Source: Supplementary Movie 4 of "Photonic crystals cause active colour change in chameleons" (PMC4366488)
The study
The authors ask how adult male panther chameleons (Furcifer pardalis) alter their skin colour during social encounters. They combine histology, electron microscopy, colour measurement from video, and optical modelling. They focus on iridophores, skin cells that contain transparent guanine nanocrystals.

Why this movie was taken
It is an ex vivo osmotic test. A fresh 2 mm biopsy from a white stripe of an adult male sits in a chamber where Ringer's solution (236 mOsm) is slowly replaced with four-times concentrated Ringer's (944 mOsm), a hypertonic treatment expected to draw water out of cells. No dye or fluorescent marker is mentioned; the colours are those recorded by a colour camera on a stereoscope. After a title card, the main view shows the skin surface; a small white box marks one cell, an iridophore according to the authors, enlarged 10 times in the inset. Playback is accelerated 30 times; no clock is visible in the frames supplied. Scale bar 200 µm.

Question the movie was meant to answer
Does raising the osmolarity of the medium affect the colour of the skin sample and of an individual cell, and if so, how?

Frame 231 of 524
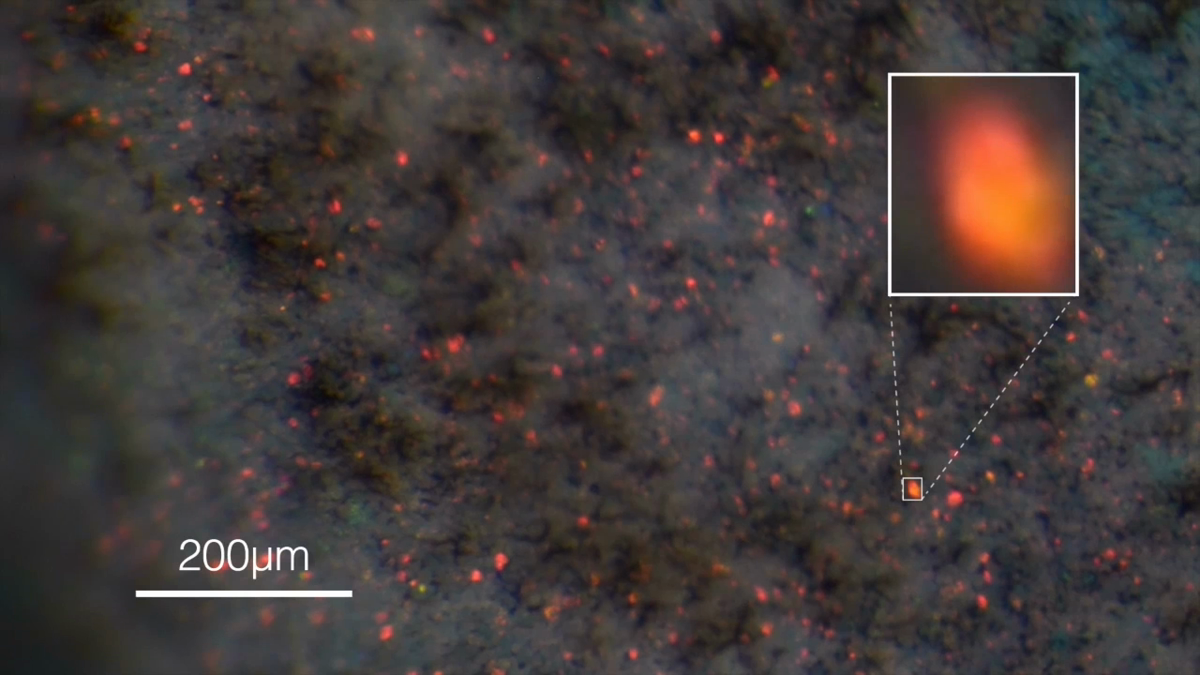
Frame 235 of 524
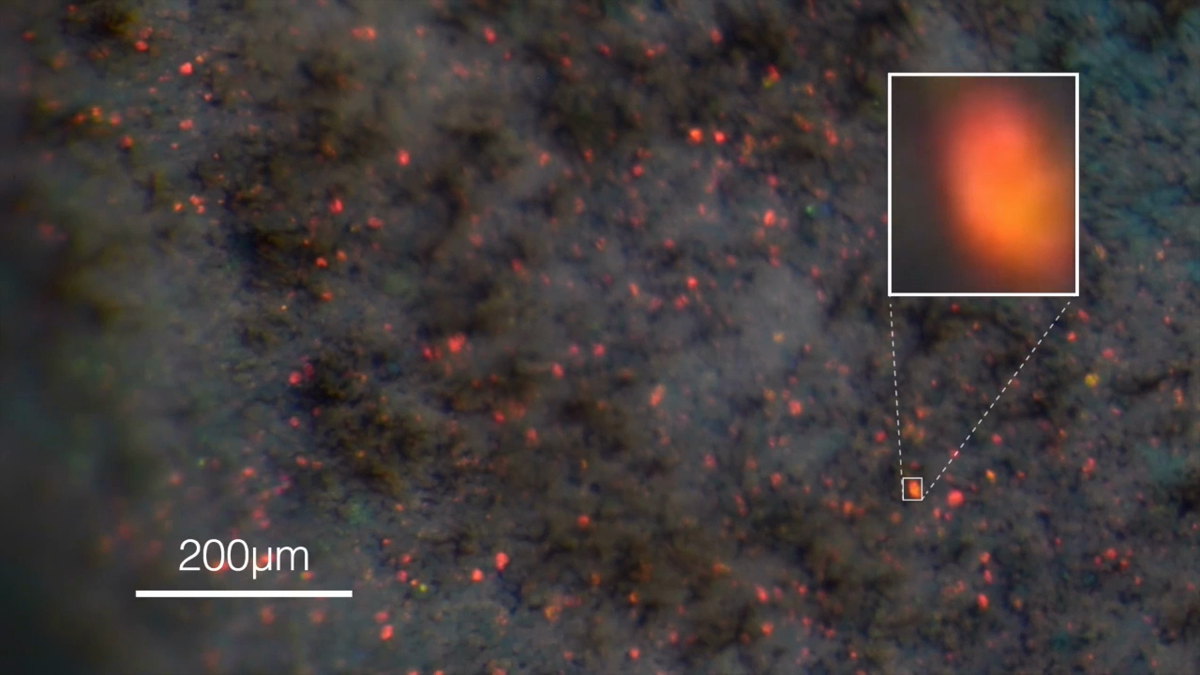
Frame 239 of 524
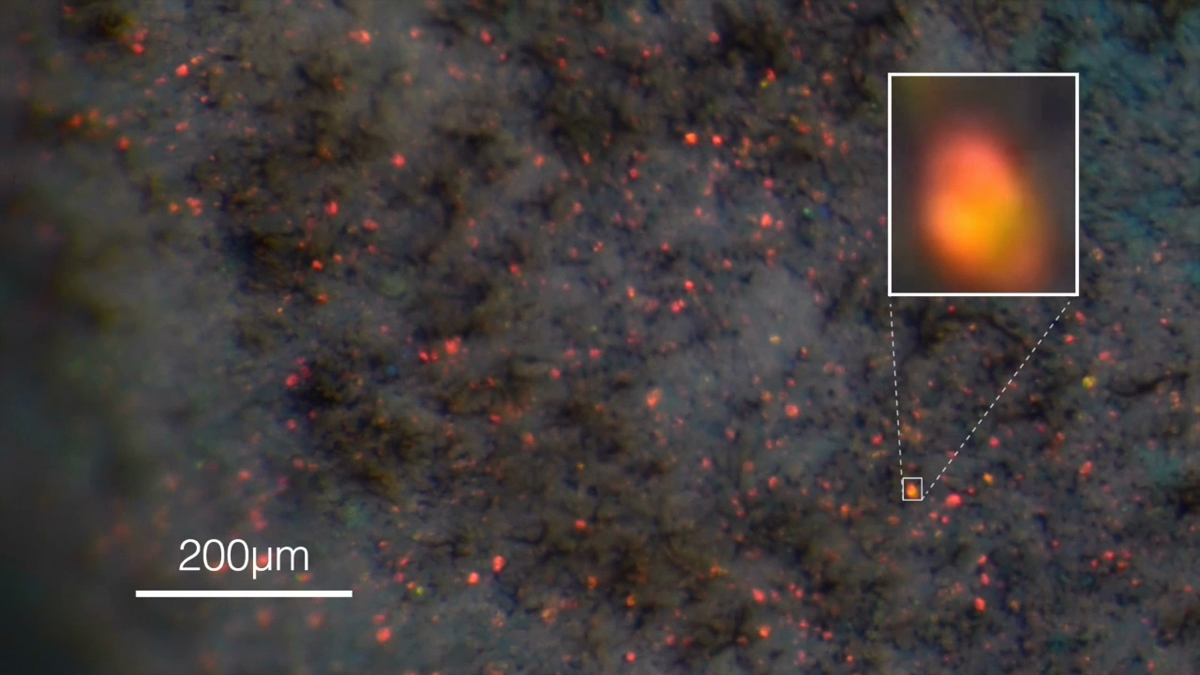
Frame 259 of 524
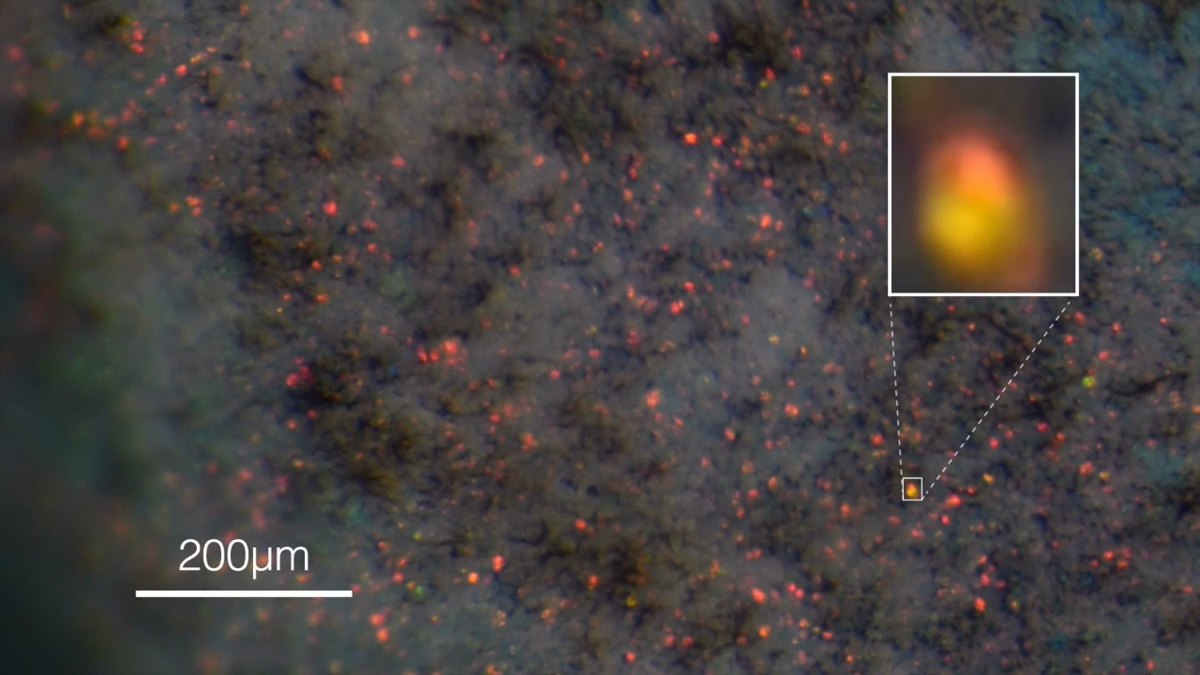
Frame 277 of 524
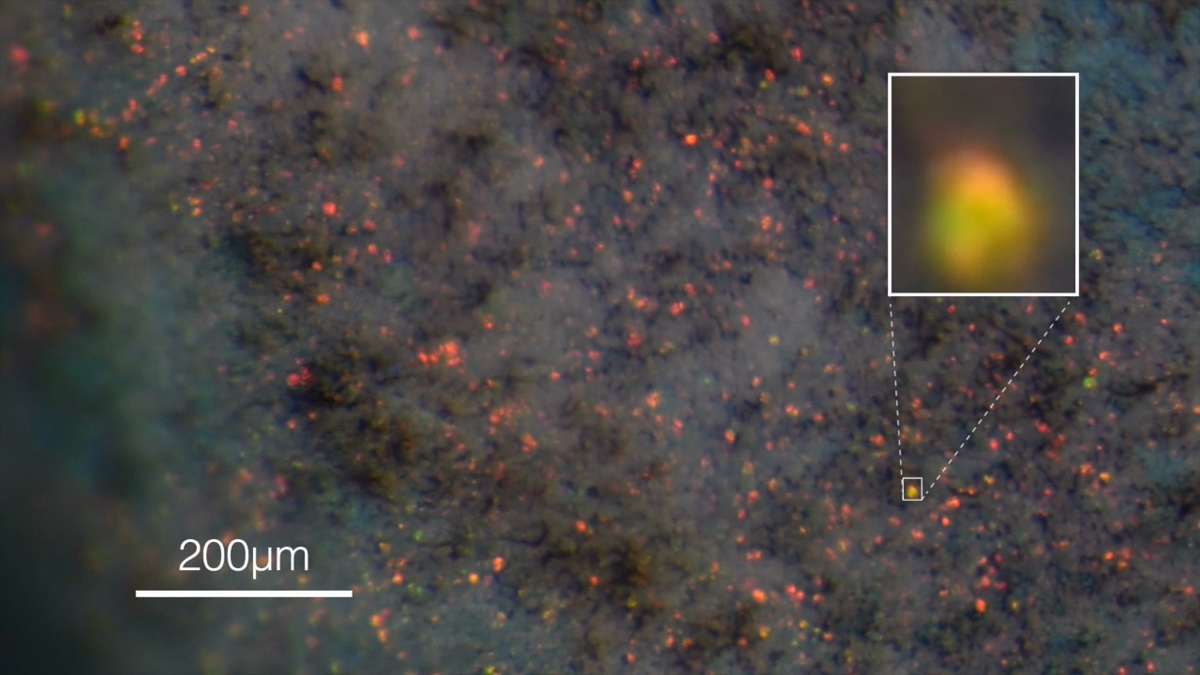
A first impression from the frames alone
Many additional red and orange spots appear before the field turns green. Seen: red and orange points look more numerous at 277-300 than at 153-239, including in places that were dark or grey. They then follow the others through orange and yellow toward green. Inference: compression could bring lattices that began in the near-infrared into visible red, which would reveal a hidden population tuned beyond red. That would be relevant because deeper near-infrared-reflecting iridophores have been proposed in chameleon skin. Sharper focus after 239, or melanin withdrawing and uncovering cells, could also raise the count.

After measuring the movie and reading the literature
Red spots appear while equally many fade
In one piece of chameleon skin in an increasingly salty bath, 28 of 303 spots were invisible at first, lit up red and mostly followed their neighbours to yellow, but 29 of 319 earlier spots faded in the same period, so there was no net gain and the hidden infrared cells proposed to explain the newcomers remain untested.

No near-infrared or depth data exist for this movie, so the proposed hidden population cannot be tested directly; and the one balance test available went against its simplest form.

The first reader saw many more red and orange spots after frame 239. Most of that increase is apparent. The picture is sharp at 153-161, softer at 162-238, and sharp again from 239. It then brightens by about a quarter up to 296, mainly in dark patches. Raw counts follow both changes. With each spot judged against its local brightness, totals are 279, 268 and 265 at frames 160, 240 and 295.

There is nonetheless real turnover. Of 303 spots at 295, 28 were absent both in the early sharp frames and at 240-245; of 319 spots at 240, 29 had gone by 285-300. Both exceed a matched earlier interval, with 9 gains and 12 losses (p=0.001 and 0.006). Appearances and losses share a median half-time, frame 270. The numbers vary with threshold, from 7 to 29 gains.

The newcomers have a consistent colour. All 28 are strongest in red at 295, 23 of 28 are redder than brightness-matched neighbours, and 24 reach yellow later. Their sites were not darker beforehand and carried no diffuse red light, so focus or pigment withdrawal does not readily explain most, although either may explain some.

Entry of S-iridophore domains from beyond red fits these colours. The authors' simulation has directions that are black at the widest spacing and become red, then yellow, and the text allows infrared reflection in the expanded state. But this does not explain the simultaneous losses, 11 of which never became yellow. Later newcomers, after 320, were no redder than others, and the timing of green was not significantly delayed after matching. Crystal tilt or changed light paths during shrinkage explain gains and losses together; zebrafish iridophores use tilt. I put infrared entry at about 35% and tilt at about 33%.

The deep-layer idea is unsupported: the paper reports that D-iridophores never changed visible colour in osmotic tests.

The paper follows one already-red cell and does not count others. What remains new is modest: in one biopsy, 28 of 303 late, red-first spots balanced by 29 of 319 losses, an unreported detail of a published mechanism. No other movie resolves cells.

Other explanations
A. Crystal tilt or altered light path as cells shrink, about 33%, nearly equal to the lead. For: births and losses balance and coincide (270 vs 270); paper reports no preferred crystal orientation; tilt changes iridophore colour in zebrafish. Against: does not require births to be redder (23 of 28). Orientation was not measured.
B. Pigment (melanin or dark-blue) withdrawing, about 14%. For: dark patches brighten most; absolute-threshold births have more brightening than established spots (1.30 vs 1.21, p=0.023). Against: no excess in the looser list (p=0.24; 38 of 86 below field median) or the 28 contrast births (p=0.98); sites not darker beforehand. A few clear cases, such as (206,230), ratio 1.74. Residual pigment could itself redden spots.
C. Focus or depth, about 13%. For: explains the 236-240 step; control turnover across focus changes is already 9 gains and 12 losses, so perhaps a third of births could be of this kind; deeper cells could lag and look redder. Against: sites blank in both focal epochs; integrated red flux over 8 px about zero at 154-240, 9.9 at 295.
D. Compression or noise, about 5%: births are smooth over tens of frames and do not follow the jumps at 226, 301, 376, 451.

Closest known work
PMC4366488 (source; opened, whole text): same movie; mechanism and simulation predict entry from beyond red; it follows an already-red cell. Left as new: a count of 28 of 303 late-appearing red-first spots, balanced by 29 of 319 losses. PMC11161791 (zebrafish; passages opened): single iridophores change colour by tilt and spacing, about half passing through red from blue to yellow; different animal, stimulus and direction; no appearance from darkness in the passages read. PMC4021644 (Phelsuma; passages opened): drying or pressure shifts depigmented green skin to blue; different reflector, no cell-level appearance in the passages read. PMC4213017 (bearded dragon; abstract from search only, not opened): colour change includes near-infrared at skin level.

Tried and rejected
Raw spot counts as evidence of growth (follow focus and brightness). Time of peak red, 325 vs 270-275, p<1e-17: biased by selecting late risers. Green-crossing time: p=0.17 amplitude-matched, p=0.03 in the opposite-to-neutral unmatched comparison (fewer births cross); G/R>=0.9 p=0.24, a check: inconclusive. Uncorrected G/R at birth: contaminated by neutral brightening, and went against the reading. My earlier statement that lost spots fade while red was too strong: 18 of 29 meet the yellow criterion at some point. Uniform camera gain rejected.

